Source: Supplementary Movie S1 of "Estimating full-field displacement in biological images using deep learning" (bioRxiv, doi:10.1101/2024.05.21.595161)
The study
The authors develop DEFORM-Net, a neural network that estimates the local displacement at every position between microscopy frames. It is trained on real images deformed by simulated motion and tested on videos of mouse heart muscle cells and Drosophila pupal cells.

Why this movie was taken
It demonstrates the method on living cultured cardiomyocytes from wild-type mice at postnatal day 3, imaged 2 days after extraction; no drug or stimulation is described. Single panel: the grey image is differential interference contrast, with no fluorescence shown. The overlaid red marks are the network's displacement vectors on a regular grid: arrows give direction and relative size, dots mean little or no displacement. No arrow scale is given, and the text does not say for this movie whether the reference is the preceding frame. About 6-8 cells are in view. Individual frames of this recording were used to make the simulated training data. Acquisition 50 Hz; printed clock 0.00 to 14.92 s; some file frames may be repeats. Scale bar 10 µm.

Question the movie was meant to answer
Where, when and in which direction does the cell material move, and how does this motion vary over time and between cells?

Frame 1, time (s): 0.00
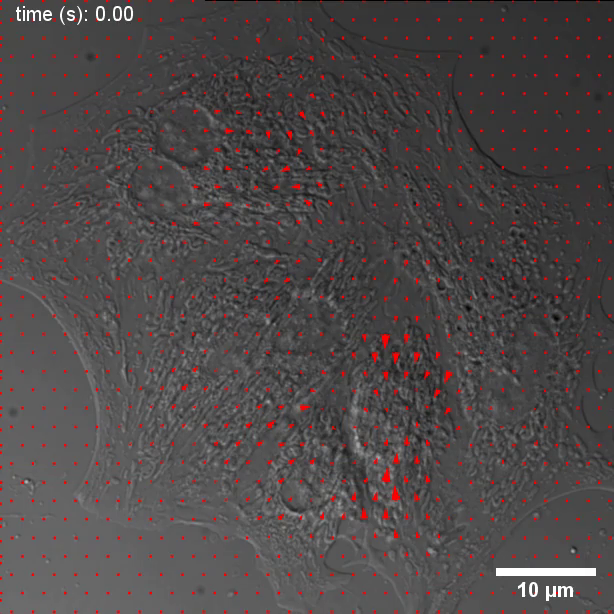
These are spontaneously active heart muscle cells from a newborn mouse, spread flat and touching their neighbours after two days in culture. In such cells, a membrane depolarisation normally admits calcium through L-type channels, ryanodine receptors release more from the sarcoplasmic reticulum, and myosin pulls on actin until SERCA and sodium-calcium exchange clear the calcium. Gap junctions can pass excitation between cells, while adhesions resist shortening. The myofibrils are not clearly resolved here; the moving texture is largely worm-like organelles, probably mitochondria, that are carried along with them. The upper cell appears to have two nuclei, fitting the known onset of binucleation in the first postnatal week. The recording asks which cells pull, when, and along which axis.

The compact, elongated cell at lower centre is already mechanically active: vectors at its two ends point inward and fade near its middle, the pattern of shortening along the long axis. Weaker vectors run through the binucleate cell, mainly beside its nuclei, and the cell to the left of the compact one, whereas the large right-hand cell shows little motion. Motion is therefore uneven at this instant, but that could mean either different strengths or different phases of one shared contraction. One frame cannot separate these, or establish a beat.

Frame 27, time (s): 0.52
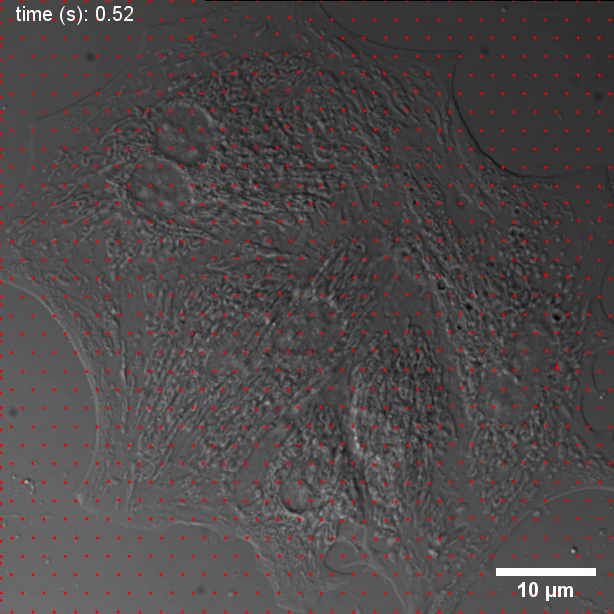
The whole group finishes a shared contraction and relaxes in a fixed order into a mechanical pause. The inward motion of 0.00 s was the end of shortening: the contents are almost still and most displaced at 0.04 to 0.08 s, the compact cell's lower end by about 0.26 µm and the binucleate cell's upper cytoplasm by about the same. The compact cell and the upper part of the oblique cell beside it then recoil first, at 0.12 s, and the binucleate cell follows at 0.16 s, its contents spreading up and back toward the nuclei. The stillness at 0.08 s is thus a turning point, so the vectors must compare closely spaced frames.

Relaxation probably follows calcium removal by SERCA and sodium-calcium exchange, which lets cross-bridges detach while titin and stretched adhesions recoil. The right-hand cell is also displaced, by about 0.15 µm, and returns last, so it was part of the contraction rather than idle; later recoil than its neighbours fits poorly with simple tugging.

The oblique cell's upper end overshoots its rest position by about 0.1 µm, and patches there keep moving until about 0.5 s. All cells are nearly still at 0.52 s. One cycle does not establish a rhythm.

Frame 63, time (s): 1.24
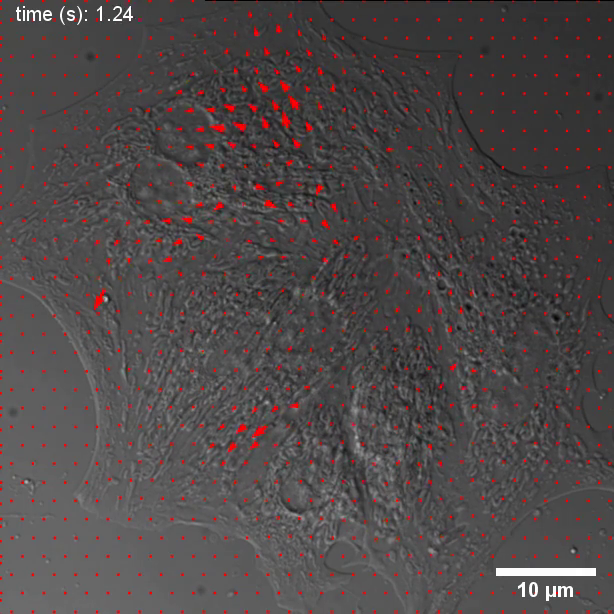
The whole group fires a second beat after a long pause. The cells stay almost still from 0.52 to 0.96 s, small shifts begin beside the binucleate cell's nuclei at 1.00 s, and at 1.04 s all of them shorten together. Material in the binucleate cell moves away from its nuclei and down from its upper margin, the compact cell's two ends converge along its long axis, and the oblique cell's lower part is drawn up its fibre axis. Myosin is probably pulling throughout the group after a near-simultaneous calcium rise, as gap-junction coupling would allow.

The contents are still at 1.08 to 1.12 s, the turning point. The compact cell and the upper oblique cell recoil first, at 1.16 s, and the binucleate cell follows at 1.20 to 1.24 s, when its upper material goes up and toward the nuclei while lower material goes mostly down and outward. By then the compact cell has almost finished, so its stillness at 1.24 s reflects early relaxation, not absence from the beat.

The two relaxations are about 1.04 s apart, though two beats do not prove regular pacing. The isolated arrow near the left margin follows a drifting particle, not contraction.

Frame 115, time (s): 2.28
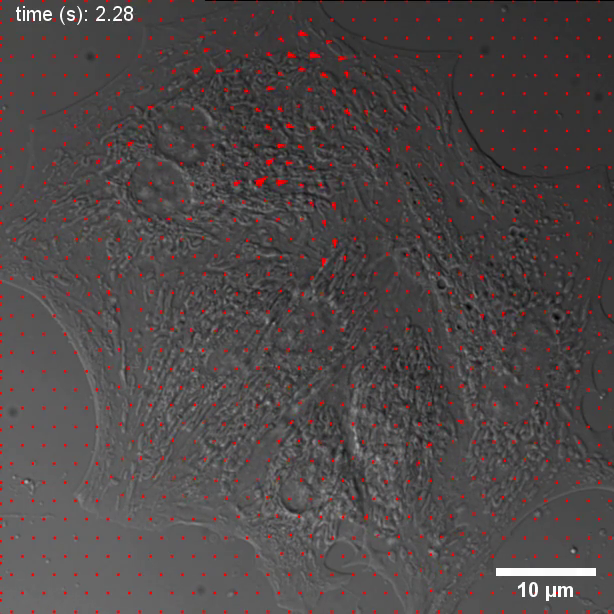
The group finishes its second beat, rests, then begins a third. By 1.28 s the binucleate cell's fast return is spent, but the oblique cell does not simply coast to rest: having lengthened slightly beyond its resting state, it shortens again by a fraction of its main stroke near 1.44 s, and its upper end settles only after 1.6 s. This fits myofibril segments that release and pull at different times better than one smooth recoil. All cells are then nearly still until 2.24 s, which probably reflects low diastolic calcium and few attached cross-bridges.

At 2.28 s coordinated motion returns, first in the binucleate cell. Material beside the nuclei shifts away from them, toward the cell's far side, and the upper margin moves the same way, which is the direction of its shortening at 1.04 s. This is therefore the start of a third contraction. The compact cell has not yet moved, although it pulled strongly in the second beat, so the binucleate cell may be activated slightly earlier; electrical coupling remains untested. Successive onsets near 1.04 and 2.28 s make a spontaneous rhythm of about one beat per 1.1 to 1.25 s likely.

The left-margin particle reverses direction during the pause, so it jitters rather than steadily drifting as I suggested.

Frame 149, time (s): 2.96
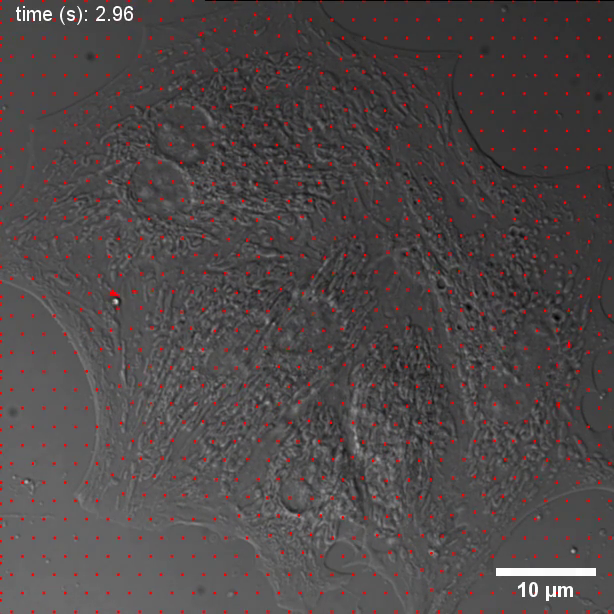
The group completes its third beat, with all phases visible. The contraction that began in the binucleate cell at 2.28 s involves every cell by 2.32 s: the compact cell's ends converge, the oblique cell's lower part is drawn up its fibre axis, and the right-hand cell's inner border shifts too. Any delay between cells is thus no more than a few hundredths of a second. The contents are still at 2.36 to 2.40 s, the turning point. The compact cell and upper oblique cell start to recoil at 2.44 s and the binucleate cell at 2.48 to 2.52 s, as expected if cross-bridges detach and elastic elements spring back. Relaxations near 0.16, 1.20 and 2.48 s put the first two intervals at 1.04 and 1.28 s, so pacing is not yet strictly regular.

The oblique cell keeps moving in patches from 2.64 to 2.88 s, when the others are almost quiet. Its ends first stand slightly farther apart than at rest, then approach again by roughly 0.1 µm near 2.9 s. In human cardiomyocytes, coupled sarcomeres overextend at the end of contraction and oscillate in length as they compete (PMC13574337), which could explain this; delayed local calcium release could too, and calcium imaging would help. By 2.96 s the group rests.

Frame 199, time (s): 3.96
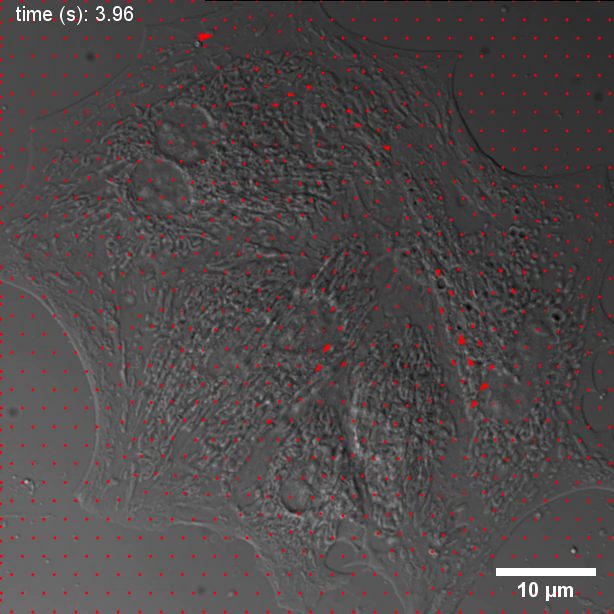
The group fires a fourth beat, caught from strong shortening to rest. After rest through 3.36 s, all four cells pull at 3.44 s. Material beside the binucleate cell's nuclei moves away from them, the oblique cell's two ends converge along its fibre axis, the compact cell's lower part is drawn inward, and the right-hand cell shifts from its outer margin as well as its inner border. At 3.48 s the compact cell is still pulling while its neighbours are nearly done, so it probably finishes slightly later. Onsets at 2.32 and 3.44 s are 1.12 s apart. The shared timing fits excitation spreading through gap junctions, though mechanical pulling could contribute.

Stillness at 3.52 s marks peak shortening. At 3.60 s relaxation is only beginning: the compact cell's ends move outward, while the few vectors beside the binucleate cell's nuclei already point back toward them. The binucleate cell's main spreading follows at 3.64 s. The right-hand cell returns last, which favours contraction of its own over tugging by neighbours that have already recoiled.

The oblique cell then shortens again, by about half of its main stroke, near 3.84 s. The right-hand cell's inner edge also shifts at 3.96 s, with its neighbours nearly still.

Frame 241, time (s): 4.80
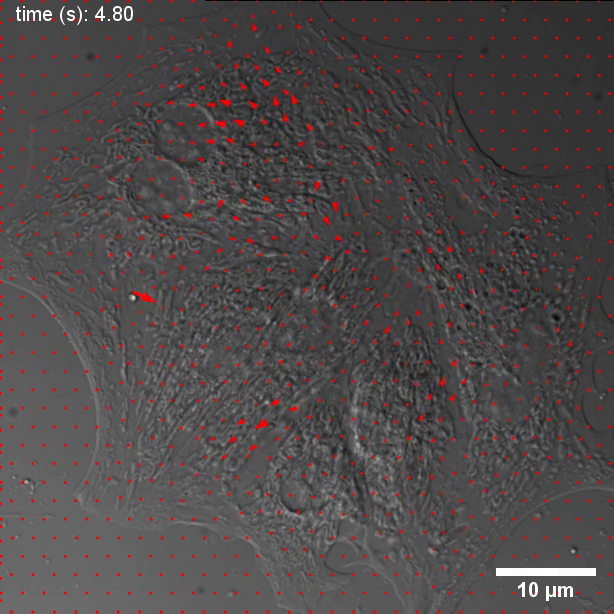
The cells rest between beats, then fire a fifth, seen from shortening to relaxation. The oblique cell's late shifts end near 4.08 s, and the contents stay almost still until 4.52 s, consistent with low diastolic calcium and few attached cross-bridges. At 4.56 s the binucleate cell and the right-hand cell pull strongly, and at 4.60 s the compact cell's ends converge, so this beat shows a short lag into the compact cell. It may be conduction delay or slower force development there; the lag is close to the sampling limit.

The stillness at 4.64 to 4.68 s is peak shortening, not rest. The compact and oblique cells recoil from 4.72 s, and the binucleate cell from 4.76 s, its material going back toward the nuclei, up and down. By 4.80 s that spreading is already fading, while the oblique cell's lower end still slides outward along its fibre axis. Shortening therefore began and reversed within about 0.16 to 0.2 s.

Onsets at 3.44 and 4.56 s are again 1.12 s apart, suggesting a regular pacemaker, whether in these cells or in coupled neighbours. The right-hand cell moves with the first pull rather than after it, so it probably contracts itself.

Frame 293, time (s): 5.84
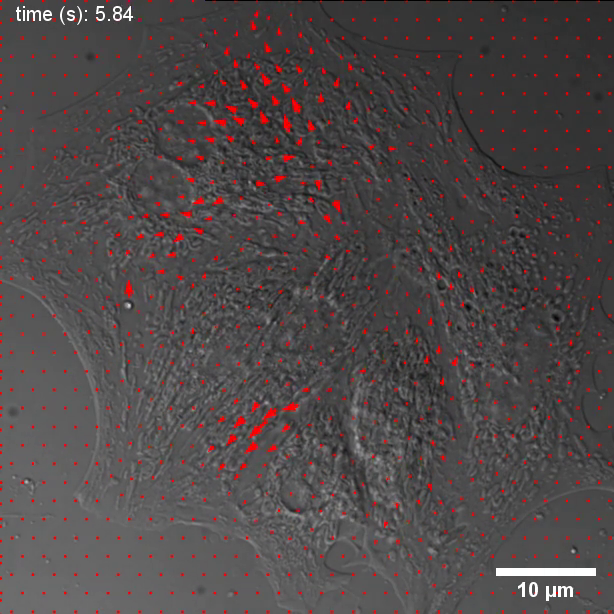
The group rests and then fires a sixth beat, seen from shared shortening to vigorous relaxation. After the fifth, the binucleate cell is nearly still by 4.96 s while patchy motion lingers in the oblique cell until about 5.2 s: its ends stand about 0.1 µm too far apart near 4.96 s, then approach again near 5.1 s. Such overshoot and rebound fit myofibril segments releasing at different times. All contents are quiet by 5.52 s.

At 5.64 s every cell shortens at once, and the small shifts along the compact cell at 5.68 s are the last of its pull, as its neighbours near their turning point. The compact cell's ends move outward again from 5.76 s, the oblique cell's by 5.80 s, and at 5.80 to 5.84 s the binucleate cell's contents spread up, toward the nuclei and downward, as expected when cross-bridges detach and strained titin and adhesions recoil.

The contents travel as far as in the fifth beat, so the larger vectors than at 4.80 s reflect an earlier relaxation phase, not a stronger beat. Onsets at 4.56 and 5.64 s are 1.08 s apart. The right-hand cell shortens with the others and again returns last.

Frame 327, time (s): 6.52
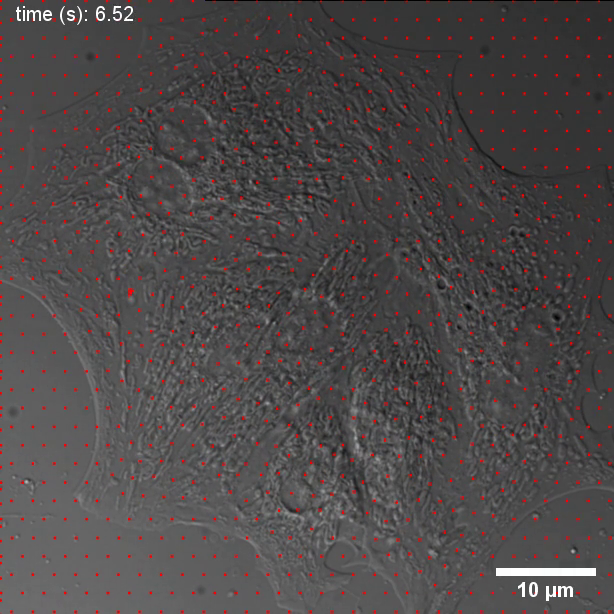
The group completes its sixth relaxation unevenly, then rests. By 5.88 s most of the binucleate cell's fast return is over, yet the oblique cell keeps working along its fibre axis. Its ends, which had moved about 0.1 µm farther apart than at rest, approach again near 6.0 to 6.04 s by about half of the main stroke before letting go. Passive recoil would carry them only outward, so some myofibrils probably shorten again, or stay tense while others yield. At 6.08 s material beside the binucleate cell's nuclei also moves slightly back toward them, after a small rebound.

The right-hand cell shows the clearest late motion: its inner border shifts by about 0.15 µm between 6.12 and 6.20 s, with a further cluster of shifts lower in the cell at 6.16 s. These come when its neighbours' main recoil is long finished, so tugging by that recoil does not explain them; local contraction is more likely. Small calcium releases could drive it, and calcium imaging would separate this from sarcomeres that merely yield unevenly.

From 6.32 to 6.52 s the cells are still, as expected at low diastolic calcium. A rhythm of about 1.1 s would bring the next relaxation near 6.9 s.

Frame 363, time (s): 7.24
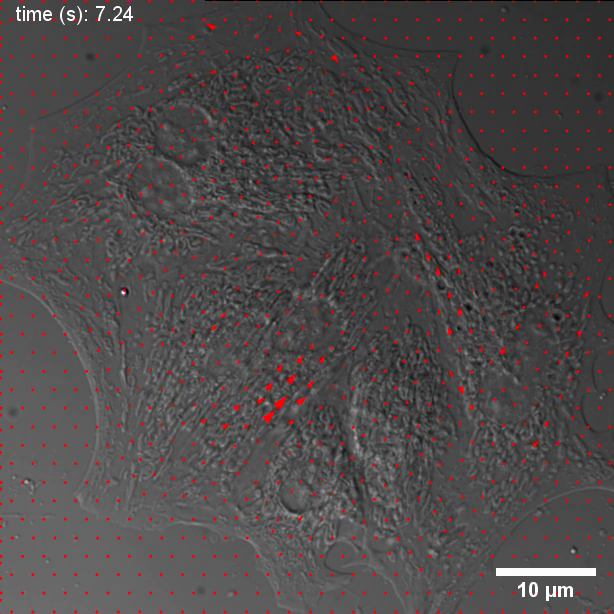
The group fires a seventh beat with all phases visible. After rest at 6.64 s, shortening starts in the binucleate cell at 6.68 s and is shared by every cell at 6.72 s, when the compact cell's two ends converge strongly. The near-stillness at 6.76 to 6.80 s is therefore peak shortening. Relaxation begins in the compact and oblique cells at 6.84 s, and at 6.88 to 6.92 s the binucleate cell's contents spread up and back toward the nuclei. The mean interval since the relaxation at 0.16 s is 1.12 s, compatible with regular pacing.

By 7.00 s most of the return is over. The oblique cell then shortens again in part near 7.0 to 7.04 s, and a patch of it moves strongly at 7.16 to 7.24 s. The right-hand cell's inner border shifts in the same period, while the binucleate and compact cells stay nearly still. Such late motion follows beat after beat but differs in site, timing and size. Because the oblique cell first relaxes past its resting length, smooth slow recoil fits poorly; segments that yield and pull at different times, or delayed local calcium release, are more likely, and calcium imaging could separate them.

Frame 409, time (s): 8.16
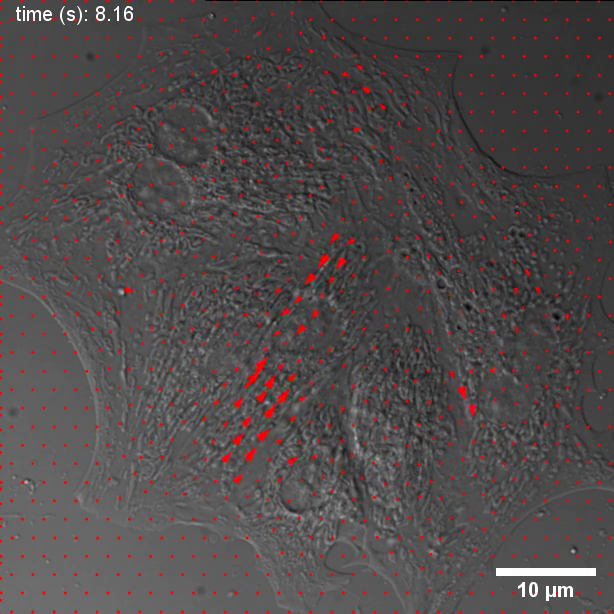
The group fires an eighth beat, and the oblique cell then contracts a second time on its own. Late motion from the seventh beat stops by 7.40 s and the cells rest until 7.72 s. At 7.76 s all of them shorten together, with strong convergence of the compact cell's ends and material in the binucleate cell moving away from its nuclei. The stillness at 7.80 to 7.84 s is peak shortening. The compact cell and upper oblique cell recoil from 7.88 s, the binucleate cell from 7.92 to 7.96 s, and by 8.00 s only small shifts remain.

The oblique cell relaxes past its resting length by about 0.1 µm, and then, at 8.16 s, its ends converge again along its fibre axis, about 0.4 s after the beat began. The binucleate cell moves only weakly and the compact cell hardly at all, so neighbours are not pulling it. Myosin is probably shortening myofibrils that span this cell alone. A delayed calcium release could cause such an after-contraction, as could sarcomeres regaining tension after overextending; calcium imaging would decide. The right-hand cell moves locally along its inner border at 8.08 to 8.16 s, out of step with the earlier joint pull.

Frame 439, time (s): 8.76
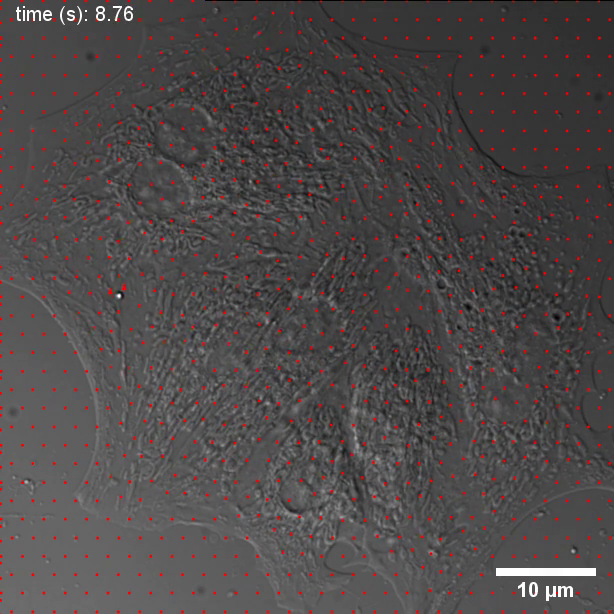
The oblique cell completes its solitary second contraction, and the whole group returns to mechanical rest. Its ends are closest at about 8.20 s, having approached by roughly 0.24 µm, about four-fifths of the stroke it made with the others. At 8.24 s material near its lower end slides outward along the fibre axis, and by 8.32 s the ends are back near rest, as expected if cross-bridges detach and elastic elements recoil. So large a stroke, with the compact cell still and the binucleate cell barely moving, is best explained by the cell's own force rather than by leftover recoil from the joint beat.

A narrow band in the binucleate cell shifts away from its nuclei at 8.24 s, the direction of shortening. Late activity is therefore not confined to one cell, though here it is small and does not spread.

By 8.36 s all contents are nearly still, and through 8.76 s only the left-margin particle jitters, consistent with low diastolic calcium. The second contraction did not trigger its neighbours, so if it came from calcium release, that release probably stayed local and raised no propagated action potential; this would need voltage imaging to test.

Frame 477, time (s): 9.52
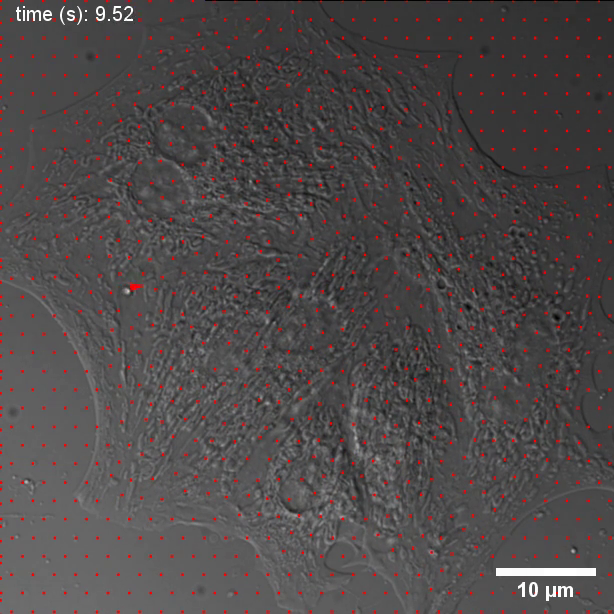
The group fires a ninth beat, as strong as the earlier ones and shared by every cell. After rest at 8.76 s, motion at 8.80 s sweeps the whole group: material in the binucleate cell moves away from its nuclei and down from the upper margin, the oblique cell's lower part is drawn up its fibre axis, and the compact cell's ends converge. The right-hand cell shortens too, including its outer margin. Near-stillness at 8.84 to 8.88 s is peak shortening. The compact cell and upper oblique cell recoil first, from 8.92 s, and the binucleate cell spreads strongly at 8.96 to 9.00 s; the small shifts at 9.04 s are the end of that return. Onsets at 7.76 and 8.80 s are 1.04 s apart.

Local motion then resumes. Patches move in the oblique cell between 9.16 and 9.32 s, most clearly as a narrow line along its upper fibres at 9.24 s, and the right-hand cell's inner border shifts at 9.12 s. They are smaller than the oblique cell's second contraction after the previous beat, so this late activity varies from beat to beat while the shared stroke hardly does. All cells are quiet by 9.52 s.

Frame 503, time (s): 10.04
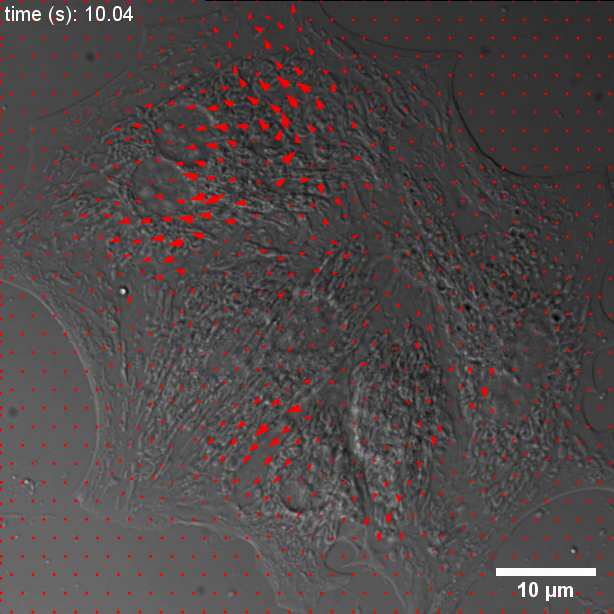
The group fires a tenth beat, with shortening, turning point and relaxation all visible. After rest through 9.80 s, motion at 9.84 s sweeps all the cells. Material in the binucleate cell moves away from the nuclei and converges with material from its upper and far margins, while the oblique cell's lower end and the compact cell's ends are drawn inward. At 9.84 s the contents are still at their resting positions and by 9.88 s they are well displaced, so the vectors describe the coming step, and most of the stroke takes only about 0.04 s. Myosin is probably shortening myofibrils throughout the group after a near-simultaneous calcium rise, as gap-junction coupling would allow. The compact cell alone is still pulling at 9.88 s.

Peak shortening falls near 9.92 s. The compact cell's lower end starts outward at 9.96 s, its ends and the upper oblique cell recoil at 10.00 s, and at 10.04 s the binucleate cell's upper material spreads outward and material beside the nuclei returns toward them. Cross-bridge detachment and elastic recoil fit this.

The onset comes 1.04 s after the last. The right-hand cell shortens broadly at 9.84 s, from its outer margin inward, and is still displaced when its neighbours have largely recoiled, so it contracts itself.

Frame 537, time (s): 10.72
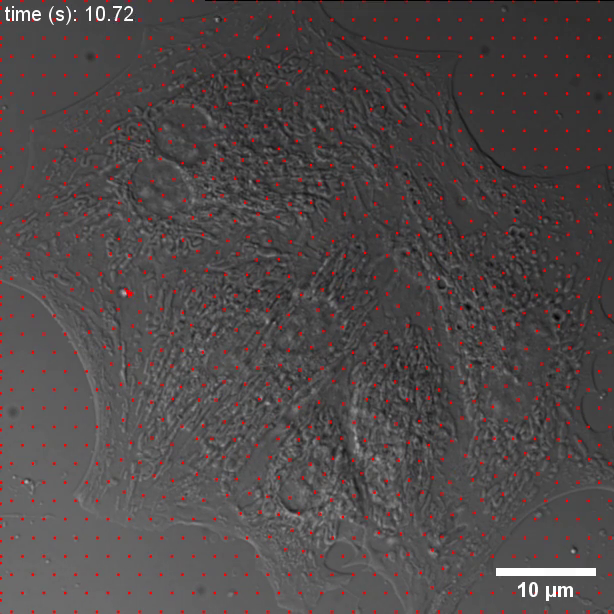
The group completes its tenth relaxation and returns to diastolic rest. The fast phase is short: the strong spreading in the binucleate cell at 10.04 s has almost stopped by 10.16 s, so most cross-bridges have probably detached and elastic recoil is largely spent.

Small, scattered shifts then reappear at 10.24 s in the binucleate cell's central cytoplasm and near both ends of the oblique cell. Coming after near-stillness, they again fit stepwise cross-bridge detachment or small local calcium releases better than one smooth recoil. They also show that late motion is not confined to the oblique and right-hand cells. By 10.40 s they have gone, apart from faint motion in the right-hand cell.

From 10.48 to 10.72 s the cells are still, consistent with low calcium between beats. Only the left-margin particle jitters, which supports its independence of the beat. Relaxations at 0.16 and 10.04 s average about 1.1 s per beat, predicting the next near 11.1 s.

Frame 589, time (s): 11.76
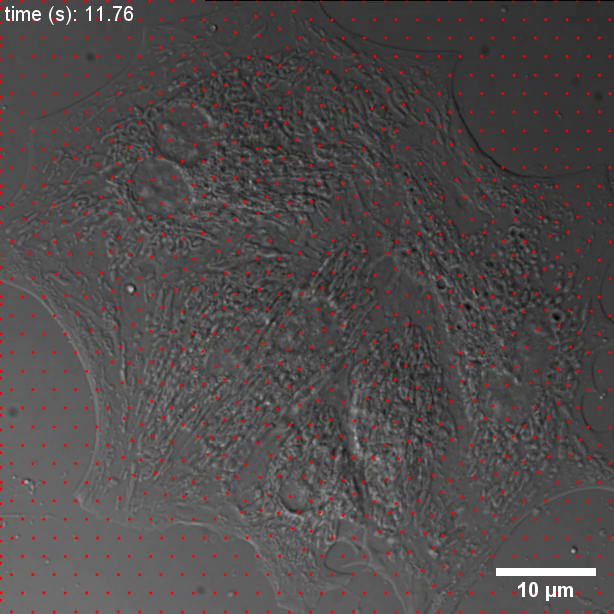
The group fires an eleventh beat, shared by every cell. After rest through 10.96 s, motion at 11.00 s sweeps the binucleate, oblique, compact and right-hand cells together. At 11.04 s the binucleate cell shows only small remaining shifts beside its nuclei, while the compact cell's two ends still pull toward its middle along its long axis. The two cells therefore start within a few hundredths of a second of each other, and the compact cell finishes shortening slightly later, perhaps through a brief conduction delay or slower force development.

The contents are still at 11.08 s, near peak shortening. The compact cell nevertheless relaxes first: its ends move outward from 11.12 s and strongly at 11.16 s, and the binucleate cell's contents spread up and back toward the nuclei mainly at 11.20 s. Its mechanical stroke is thus shorter than its neighbour's, which could reflect faster calcium removal or a stiffer attachment.

By 11.24 s the compact cell is almost still. The oblique cell shortens again in part near 11.36 s and its patches persist until about 11.6 s, while the right-hand cell's inner border shifts near 11.5 s. This fits segments yielding and pulling at different times, or weak local calcium release. All cells rest by 11.76 s.

